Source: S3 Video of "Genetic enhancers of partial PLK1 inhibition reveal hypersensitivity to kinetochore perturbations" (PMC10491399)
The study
The authors use a genome-wide CRISPR screen and follow-up imaging to ask how loss of other genes affects human cells in which PLK1 is partially inhibited by low doses of drugs such as BI2536. KIF18A, a kinesin-8 motor that acts on microtubules, is one of the genes followed up.

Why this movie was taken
It belongs to a live-imaging set comparing control, KIF18A and SKA1 siRNA, each with BI2536 or with solvent (DMSO) only. This is the KIF18A siRNA, DMSO-only condition, with no PLK1 inhibitor. Cells are hTERT RPE-1 (human retinal pigment epithelial) expressing H2B-GFP (chromosomes, green) and α-Tubulin-mRFP (microtubules, magenta), filmed 72 h after the first siRNA transfection. Single panel, spinning-disk confocal, 40X oil objective, one image every 5.5 min. The printed clock runs from -27.5 to 280.5 min; time zero is nuclear envelope breakdown, scored when tubulin signal enters the nuclear area. No scale bar is given.

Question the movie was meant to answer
How does a cell treated with KIF18A siRNA alone go through mitosis, and with what timing?

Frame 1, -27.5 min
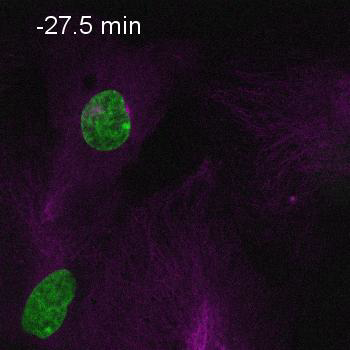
In these near-diploid RPE-1 cells, H2B-GFP marks the chromatin and α-tubulin-mRFP the microtubules that will be rebuilt into a spindle. In mitosis, kinetochores attach sister chromatids to microtubules from opposite poles, and the checkpoint delays anaphase while kinetochores remain unattached. KIF18A normally gathers at the plus ends of kinetochore microtubules and damps their growth and shrinkage, so that chromosomes settle into a tight metaphase plate. In other work, its loss leaves chromosomes swinging widely and poorly aligned, though many diploid cells still divide. With PLK1 uninhibited, this movie tests what KIF18A siRNA does alone; knockdown itself cannot be seen here.

The upper cell, probably the one about to divide, is still before nuclear envelope breakdown. Its chromatin fills a smooth-edged nucleus, mottled but without separate condensed chromosomes, and tubulin remains largely outside. A tubulin focus lies in a shallow dent of the nucleus, probably the centrosome region, which would fit late G2 or very early prophase. The compact, bright H2B body at the nuclear edge may be the inactive X, since RPE-1 is a female line and the lower nucleus has a similar spot. Fine microtubule arrays in the surrounding spread cells are typical of interphase.

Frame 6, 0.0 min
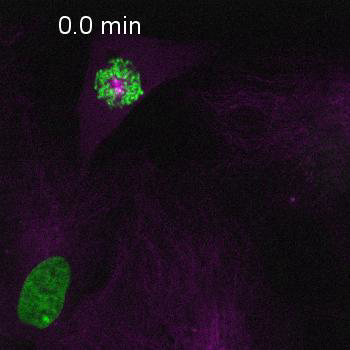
The upper cell has gone through prophase and entered prometaphase, with an early spindle forming where its nucleus was. Its chromatin is still diffuse at -16.5 min, then condenses quickly: the nucleus is round and granular by -11 min, threadlike by -5.5 min, and at 0 min has lost its smooth outline to reveal separate chromosomes. This fits Cdk1-driven condensin activity and lamina disassembly, with envelope breakdown falling within the last 5.5 min step.

Meanwhile the two tubulin foci, probably the separated centrosomes, change places relative to the nucleus. At -22 min one overlies its upper part and the other sits at its edge; by -11 min a focus lies over the nuclear centre, and by -5.5 min a single bright one does. At 0 min the chromosomes ring a bright tubulin core, resembling the prometaphase rosette known from other human cells. Centrosomes that were already apart seldom rejoin, so they probably now lie above and below the nucleus, stacking the poles along the viewing axis.

The cell margins draw inward and cytoplasmic tubulin becomes more even, as expected when interphase microtubules disassemble and the cell rounds. Entry looks unimpaired; KIF18A's main role, in alignment, comes next. The lower cell stays in interphase.

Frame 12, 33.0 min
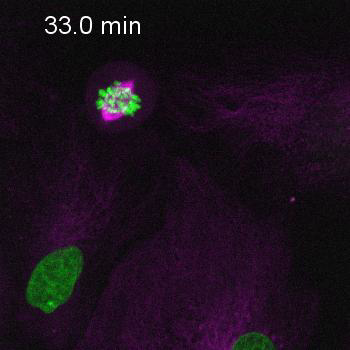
The cell has built a bipolar spindle but has not gathered its chromosomes into a tight plate. By 11 min two tubulin-rich poles lie on opposite sides of the chromosomes, probably because a spindle first seen end-on has turned, although further pole separation may add to it. The cell meanwhile pulls in its extensions and is round by about 16-22 min.

Some chromosomes still overlap the lower-left pole at 16.5-22 min, but both poles are largely clear by 27.5 min. Chromosomes are therefore probably congressing, with much of the spindle attached. Yet at 33 min they still fill a broad, ragged zone between the poles, no narrower along the spindle than at 16.5 min. That fits poorly damped kinetochore-microtubule dynamics after KIF18A loss, although a tilted plate would also look broad in this view.

No sisters have separated. In the matched control-siRNA cell of this set, also without inhibitor, chromosomes form a compact band by 16.5 min but anaphase comes only between 44 and 49.5 min. This cell therefore already looks behind in alignment, but at 33 min it is not yet late.

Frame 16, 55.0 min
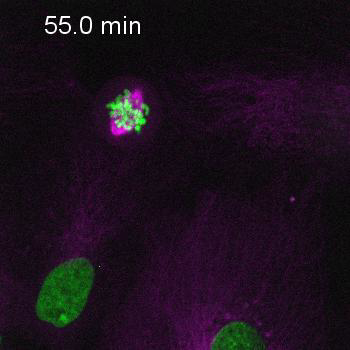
The cell remains held before anaphase, with an intact bipolar spindle that still cannot keep its chromosomes at the equator. Chromosomes reappear over the lower-left pole at 38.5 min, and at 44 min a clump lies beside that pole while others overlap the opposite one. By 49.5 min the clump is no longer there, so it has either moved back toward the middle or left the focal plane. The earlier clearing of the poles was therefore not lasting congression.

This changing arrangement makes a tilted but orderly plate a less likely explanation. It fits weakly damped kinetochore microtubules after KIF18A loss, although 5.5 min sampling is too coarse to follow oscillations, which in other human cells take only minutes or less.

The two poles keep nearly the same axis but creep apart: the spindle is about 10% longer than at 33 min and about 20% longer than at 11 min. In other work, KIF18A is needed to keep spindle length in check [PMC6337737], so this could be part of the same defect, although a spindle settling flatter into view would also look longer. Both poles stay intact, so the main trouble is chromosome positioning. At 55 min no sisters have separated, just past the 44-49.5 min at which the matched control cell entered anaphase; continued checkpoint signalling from unstable attachments is the likely cause.

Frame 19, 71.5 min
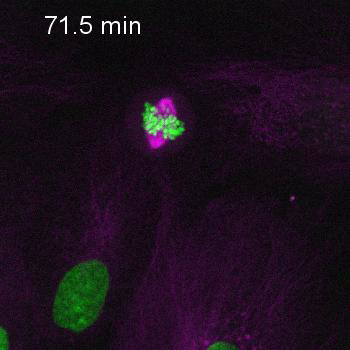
The cell is gathering its chromosomes toward the equator again, this time into a more coherent though still loose band, and it remains in mitosis without sister separation. At 60.5 min a band crosses the spindle, but single chromosomes overlap the tubulin near each pole. At 66 min some still lie toward the upper pole, and by 71.5 min both poles are clear. Stragglers have therefore probably congressed, although some may have left the focal plane, and the earlier clearing of the poles did not last.

The band is still thick and ragged, especially at its outer ends, where chromosomes spread along the spindle axis. This suggests that most kinetochores are attached, while weak damping of their microtubules lets chromosomes sit off-centre.

The spindle keeps its two poles and roughly the same length, turning only slightly. With anaphase still not begun at 71.5 min, a few unstable or low-tension attachments are probably keeping the checkpoint on.

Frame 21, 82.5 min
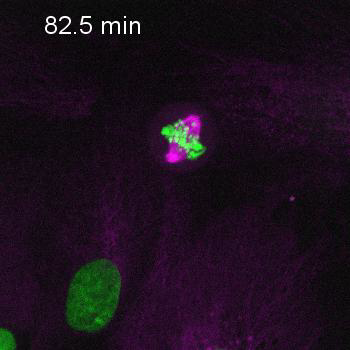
The cell is still in its prolonged pre-anaphase state, with chromosomes held around the spindle equator but not in a tight plate. By 77 min they form a crosswise band with both poles clear, so the gathering seen at 71.5 min persists for at least one more step. By 82.5 min the band's middle looks narrower, yet small chromosome pieces overlap the tubulin near the upper pole and the band's outer ends remain splayed. Alignment is thus partly kept and partly lost, as expected if kinetochore microtubules grow and shrink with too little KIF18A damping, although one plane may miss chromosomes above or below.

The bipolar spindle also rocks, upright at 77 min and clearly tilted by 82.5 min, without a clear lasting change in length. Cortical dynein pulling on astral microtubules probably turns it, and the chromosome band turns with it, which suggests that most chromosomes are mechanically coupled to the spindle. No sisters have separated, so the checkpoint is probably still unsatisfied.

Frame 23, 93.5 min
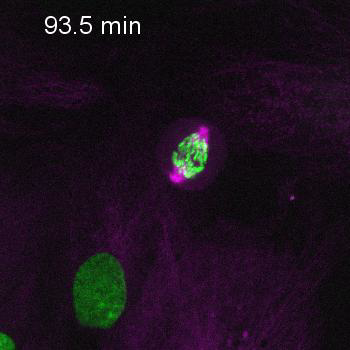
The cell abruptly reorganises its spindle and chromosomes between 88 and 93.5 min, possibly as it enters anaphase. At 88 min the chromosomes still form a thick, ragged crosswise band with both poles largely clear. One step later the band is gone: the chromosomes fill an oval reaching nearly to both poles, many look like rods lying along the spindle axis, and the splayed outer ends have drawn inward. The pole tips also sit roughly 15% farther apart, a clear jump after spindle length had held steady since about 60 min.

Separase cleavage of cohesin would explain this, with sisters pulled poleward from scattered starting positions while the spindle elongates. Two separate sets are not yet visible, so this is not certain. Chromosomes could instead have scattered while still under checkpoint arrest, through poor KIF18A damping or cohesion fatigue (sisters pulled apart during a long delay), and a spindle tipping flatter into the focal plane would look longer. Lasting separation into two masses would favour anaphase; a re-formed band would argue against it.

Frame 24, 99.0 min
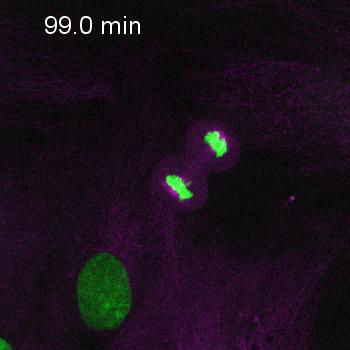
The cell has completed chromosome segregation and is now in late anaphase or telophase, with cytokinesis under way. The chromosomes scattered between the poles at 93.5 min now form two compact masses of similar size, their centres separated by nearly the whole length of the previous step's spindle. This makes early anaphase the best reading of 93.5 min, so onset probably fell between 88 and 93.5 min, about 90 min after envelope breakdown and roughly twice the time taken by the matched control-siRNA cell (44-49.5 min). The checkpoint was therefore probably satisfied or overcome at last, letting APC/C trigger separase and cyclin B loss, even though no tight plate was ever seen.

Tubulin is now reduced to thin caps on the polar faces, as expected once kinetochore fibres shorten, while faint microtubules span the midzone. A furrow has narrowed the cell between the masses, probably through RhoA-driven actomyosin contraction guided by the midzone.

A faint chromatin stub projects from the lower mass toward the midzone. It may be a trailing arm or a lagging chromosome, so equal segregation cannot be assumed.

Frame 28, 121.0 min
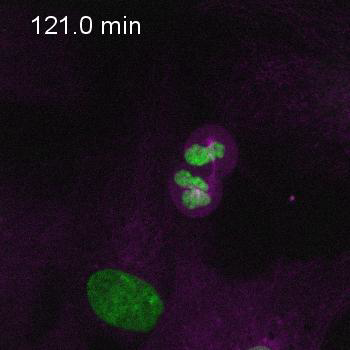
The cell has cleaved into two daughters that are rebuilding nuclei while a microtubule bridge still joins them. By 104.5 min the faint midzone has become a tight tubulin bundle, as expected when the furrow compacts antiparallel microtubules. The bridge then shortens, bends and fades, and the daughters swing closer together; complete abscission cannot be judged here.

H2B-GFP dims and spreads from about 110 min as chromatin decondenses, fitting falling Cdk1 activity and nuclear envelope reassembly. The masses, compact at 104.5 min, become lobed: by 121 min the upper has two unequal lobes and the lower is deeply cleft, with tubulin in the indentations. Microtubules from the centrosomes may be denting soft new nuclei, or chromosome groups may have been enclosed unevenly after disordered anaphase. In other work, KIF18A loss promotes abnormal nuclei and micronuclei, but young nuclei are often lobed.

The earlier stub does not persist as a distinct lagging chromosome, and no chromatin visibly spans the bridge. Both daughters remain round.

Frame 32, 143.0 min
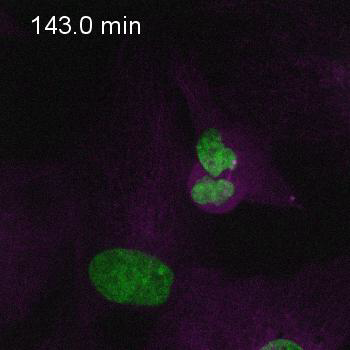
The daughters are returning to interphase, but not in step: the upper one respreads while the lower stays round. Between 132 and 137.5 min the upper daughter flattens and sends out two long, microtubule-containing extensions, probably through renewed adhesion and Rac-driven protrusion as mitotic rounding forces relax. A short tubulin strand still links the daughters at 143 min, ending in a bright focus at the edge of the upper nucleus, so the bridge may not yet be cut.

The upper nucleus grows by more than half in outline over this interval as its cell flattens, whereas the lower one hardly changes. H2B-GFP dims in both, fitting continued decondensation and import through new nuclear pores, so cell spreading probably accounts for much of the difference in area. Their lobes rearrange but do not resolve. In the lower daughter, a small round body beside the main nucleus at 132 and 137.5 min remains joined to it by a narrow neck, and at 143 min the nucleus appears bilobed with two broadly joined parts, so it is a connected lobe rather than a free micronucleus. Tubulin lay in the clefts until 132 min, supporting microtubule indentation, but uneven enclosure of scattered chromosomes after KIF18A loss remains possible.

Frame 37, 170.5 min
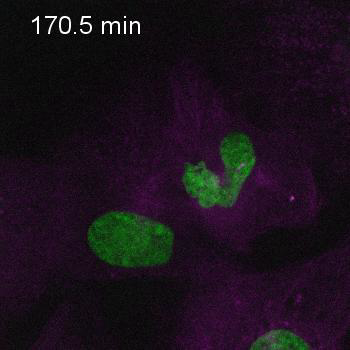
The second daughter now respreads too, so both are back in an interphase-like form about 75 min after anaphase onset. It keeps its round outline until about 159.5 min, then flattens by 165 min as adhesion and Rac-driven protrusion probably take over. The spreading first daughter broadens its thin extensions into wider sheets.

The nuclei meet at 148.5 min, overlap, then open into a V joined at its base. Since a narrow gap separated them at 143 min, overlap of flattening daughters is likelier than a chromatin bridge. No clear border shows between the cells, but the compact tubulin focus at the end of the intercellular strand stays beside the upper nucleus to 165 min and becomes a short streak at 170.5 min. It is therefore probably the midbody or bridge remnant, which argues against furrow regression. Broader tubulin patches, one beside each nucleus, are likelier centrosome regions.

The nuclei now differ: the upper has smoothed its lobes but tapers, whereas the lower is knobbly with small buds. Uneven envelope enclosure after disordered anaphase and microtubule pressure could both contribute. The defect is not specific to KIF18A loss, because daughters of the matched control-siRNA cell also have lobed nuclei, one with a nearly separate piece, about 90 min after anaphase. No clearly free micronucleus is visible.

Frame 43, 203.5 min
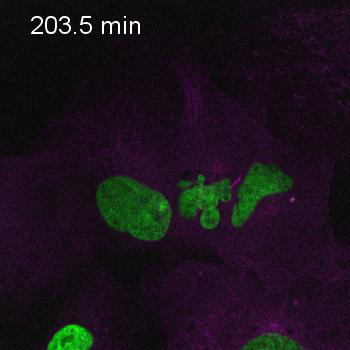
The two daughters have settled into separate interphase cells, but one keeps a severely misshapen nucleus. The nuclei come apart between 170.5 and 181.5 min with no chromatin strand between them, supporting overlap over a chromatin bridge. From about 187 min a thin tubulin strand is clear in the gap. It follows on from the streak that overlay the upper nucleus at 170.5 min, so it is probably the residual intercellular bridge or midbody. This argues against furrow regression, although abscission remains unproven.

The lobulated nucleus resolves into several round lobes, some with brighter rims, plus a bud on a thin stalk. Tubulin no longer visibly fills the clefts, so continuing microtubule indentation cannot be the whole explanation, and uneven envelope enclosure of the chromosomes is a good candidate. KIF18A loss need not be the cause: control-siRNA daughters of this line also form lobed nuclei, though this one has more buds. A small body beside it looks detached from about 187 min, possibly a micronucleus, though a connection could lie out of focus. The sister nucleus reshapes from a tapered form to a smooth, bent wedge; the two nuclei have about the same projected area, so the defect is in shape rather than size.

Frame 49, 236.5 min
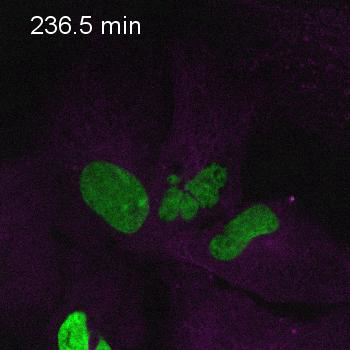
The daughters are moving apart as interphase cells, and the abnormal nucleus is growing into fewer, larger lobes rather than recovering a smooth shape: its outline covers about 20% more area than at 203.5 min while its H2B signal thins. The tubulin bridge stays clear until about 225.5 min, is short and faint at 231 min, and is not visible at 236.5 min. With the widening gap between the nuclei, this could reflect microtubule loss around abscission, but one frame without it may equally be loss of focus.

The lobulated nucleus now has two lobed parts separated by a deep cleft, joined narrowly if at all in this plane. Its stalked bud lies at the cleft by 231 min and is no longer distinct at 236.5 min, so it may have been absorbed or gone out of view. The small body beside it persists, now round with a clear gap, strengthening the micronucleus reading. If so, it probably contains chromosome material enclosed separately as the nucleus re-formed.

The sister nucleus also remains imperfect, now bean-shaped with a waist, perhaps moulded as its cell migrates.

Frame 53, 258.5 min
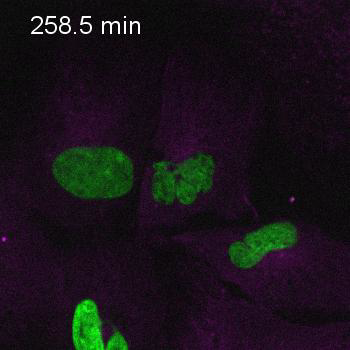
The daughters keep drawing apart as interphase cells, and the abnormal nucleus is regrouping its lobes without rounding up. At 236.5 min its middle lobe belonged with the left part; by 247.5 min a cleft separates them and the middle lobe sits against the right part. The deep cleft seen earlier is therefore not a fixed division. Tubulin is enriched beside the nucleus, above the cleft, probably around the centrosome, so microtubule forces may still help shape the lobes, whatever first formed them.

The small body touches the left lobe from about 242 min and looks continuous with it by 258.5 min, which weakens the micronucleus reading: it may be a connected bud, or a micronucleus pressed against the lobe.

The sister nucleus keeps its waist, now a narrow notch that sets off a round lobe; the notch is no deeper than before, so its shape has largely stabilised.

A short tubulin strand is visible between the daughters from 242 min. If it is the bridge remnant, its absence at 236.5 min was loss of focus, not evidence of abscission.

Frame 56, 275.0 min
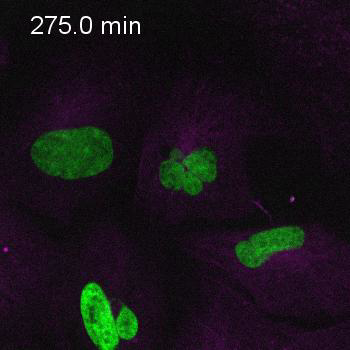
The misshapen nucleus is drawing its lobes together around the centrosome region, but they are not merging into a smooth nucleus. Its cleft stays open until about 269.5 min; by 275 min the left and middle lobes abut below, leaving a small central gap. Tubulin is still concentrated above this gap and seems to enter it, so centrosomal microtubules probably help arrange the lobes. The small, dim body stays against the left lobe, favouring a bud, though one plane cannot prove continuity.

The sister's notch keeps about the same depth, so that nucleus is holding its bent form. The tubulin strand persists between the separating daughters, from the corner of the lobulated-nucleus cell toward its sister, supporting a bridge remnant and leaving abscission unproven.

A brighter neighbour, only partly in view until now, has a large nucleus beside a small, teardrop-shaped one, joined by a faint curved H2B thread. This could be a chromatin bridge from an earlier faulty division, but that division was not seen.

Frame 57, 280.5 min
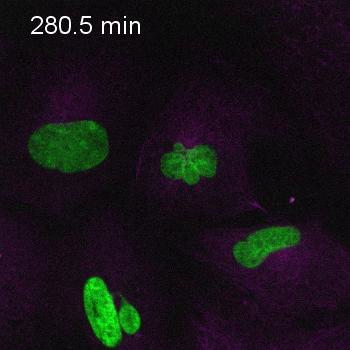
The misshapen nucleus has drawn its lobes closer together without becoming smooth. Since 269.5 min its outline has shrunk by nearly a quarter while its H2B signal has brightened, and it now fills its outline about as compactly as its sister does. The central gap has closed, but bright H2B seams still separate the lobes, so the chromatin territories are probably pressed together, perhaps still divided by folded envelope, rather than merged. The small body is now a distinct round knob against the upper edge near the tubulin-rich centrosome region, still favouring a bud, though one plane cannot exclude a micronucleus. The sister keeps its notch.

The tubulin strand now fans out from the tapered corner of the lobulated-nucleus daughter and no longer clearly reaches the sister, so it may be a bridge stump or a retracting cell edge; abscission remains unproven. In the neighbour, the teardrop nucleus has a sharper tip pointing along the faint thread that still links it to the larger nucleus, suggesting pulling.

Overall, this cell reached anaphase about 90 min after envelope breakdown, against 44-49.5 min in the matched control cell, without a lasting tight plate, and divided into two daughters. That fits KIF18A loss delaying rather than blocking mitosis, though one cell cannot establish typical timing. The lobed nuclei are weaker evidence, because control daughters show them too.

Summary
Spindle microtubules attach to sister chromatids and bring them to the equator, while the checkpoint holds anaphase until kinetochores are properly attached. KIF18A normally damps kinetochore-microtubule growth and shrinkage, tightening that alignment. This RPE-1 cell condensed its chromatin from about -11 min, while its two tubulin foci moved over the nucleus, and lost its nuclear envelope by 0 min; the spindle was first seen end-on, then as clearly bipolar by 11 min. Its chromosomes gathered and scattered repeatedly: stragglers overlapped the poles at 38.5-44 min, and a loose band re-formed at 71.5-77 min. The spindle stayed bipolar but lengthened by about a quarter between 11 and 60 min. Anaphase probably began between 88 and 93.5 min, and by 99 min two chromosome masses had separated and a furrow had formed. The daughters rebuilt lobed nuclei by 121 min and respread at about 137.5 and 165 min. One nucleus stayed lobulated, its lobes pressed together by 280.5 min; the other became a smoother, notched bean. A tubulin bridge persisted for a long time, so abscission remains unproven.

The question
The movie answers this clearly for one cell, but only partly for the KIF18A siRNA condition. The cell enters mitosis, builds a bipolar spindle, fails to hold a tight metaphase plate, and still divides in two. Anaphase comes about 90 min after envelope breakdown, against 44-49.5 min in the control-siRNA, DMSO-only cell of the same set, so the delay is about twofold. That control formed a compact band by 16.5 min, although its band looked broader again, possibly by tilting, before anaphase; the broad band here is therefore less telling than the stragglers at the poles. The frames from 33 to 88 min show loose alignment, and those after about 50 min the delay; 93.5 and 99 min bracket segregation; 121 min shows two daughters. Poor kinetochore-microtubule damping and continued checkpoint signalling are likely causes, but neither was measured. In other work, KIF18A knockdown lengthens the time to anaphase even in diploid or near-diploid cells, by less than in chromosomally unstable tumour cells [PMC7900194]. Knockdown was not visible, and typical timing needs many cells per condition.

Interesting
1. One daughter's nucleus stays far more lobulated than its sister's for over an hour (203.5-269.5 min), then draws its lobes together. Chromosomes may have been enclosed unevenly, with microtubules rearranging the lobes afterwards. The asymmetry is clear; its link to KIF18A is not, because daughters of the control-siRNA cell also form lobed nuclei, one with a nearly separate piece. Scoring nuclear shape in many daughters per condition, Lamin B1 and LBR imaging in 3D, brief microtubule depolymerisation after mitosis, and chromosome counts by FISH would test this.

2. The cell enters anaphase without a tight plate ever being seen. The checkpoint may be satisfied by attachment despite poor alignment, or overcome after a long delay. I am fairly confident of the misalignment, but not of the mechanism. Mad1 or Mad2 and cyclin B1 reporters with faster z-stacks, plus Mps1 inhibition, could separate these.

3. The daughters respread nearly 30 min apart, and the later one probably inherits the lobulated nucleus, although overlap makes tracking imperfect. Unequal adhesion or delayed mitotic exit could explain this; with one pair, it may be chance. Many sister pairs could be scored with a Cdk1-activity sensor and a focal-adhesion marker.

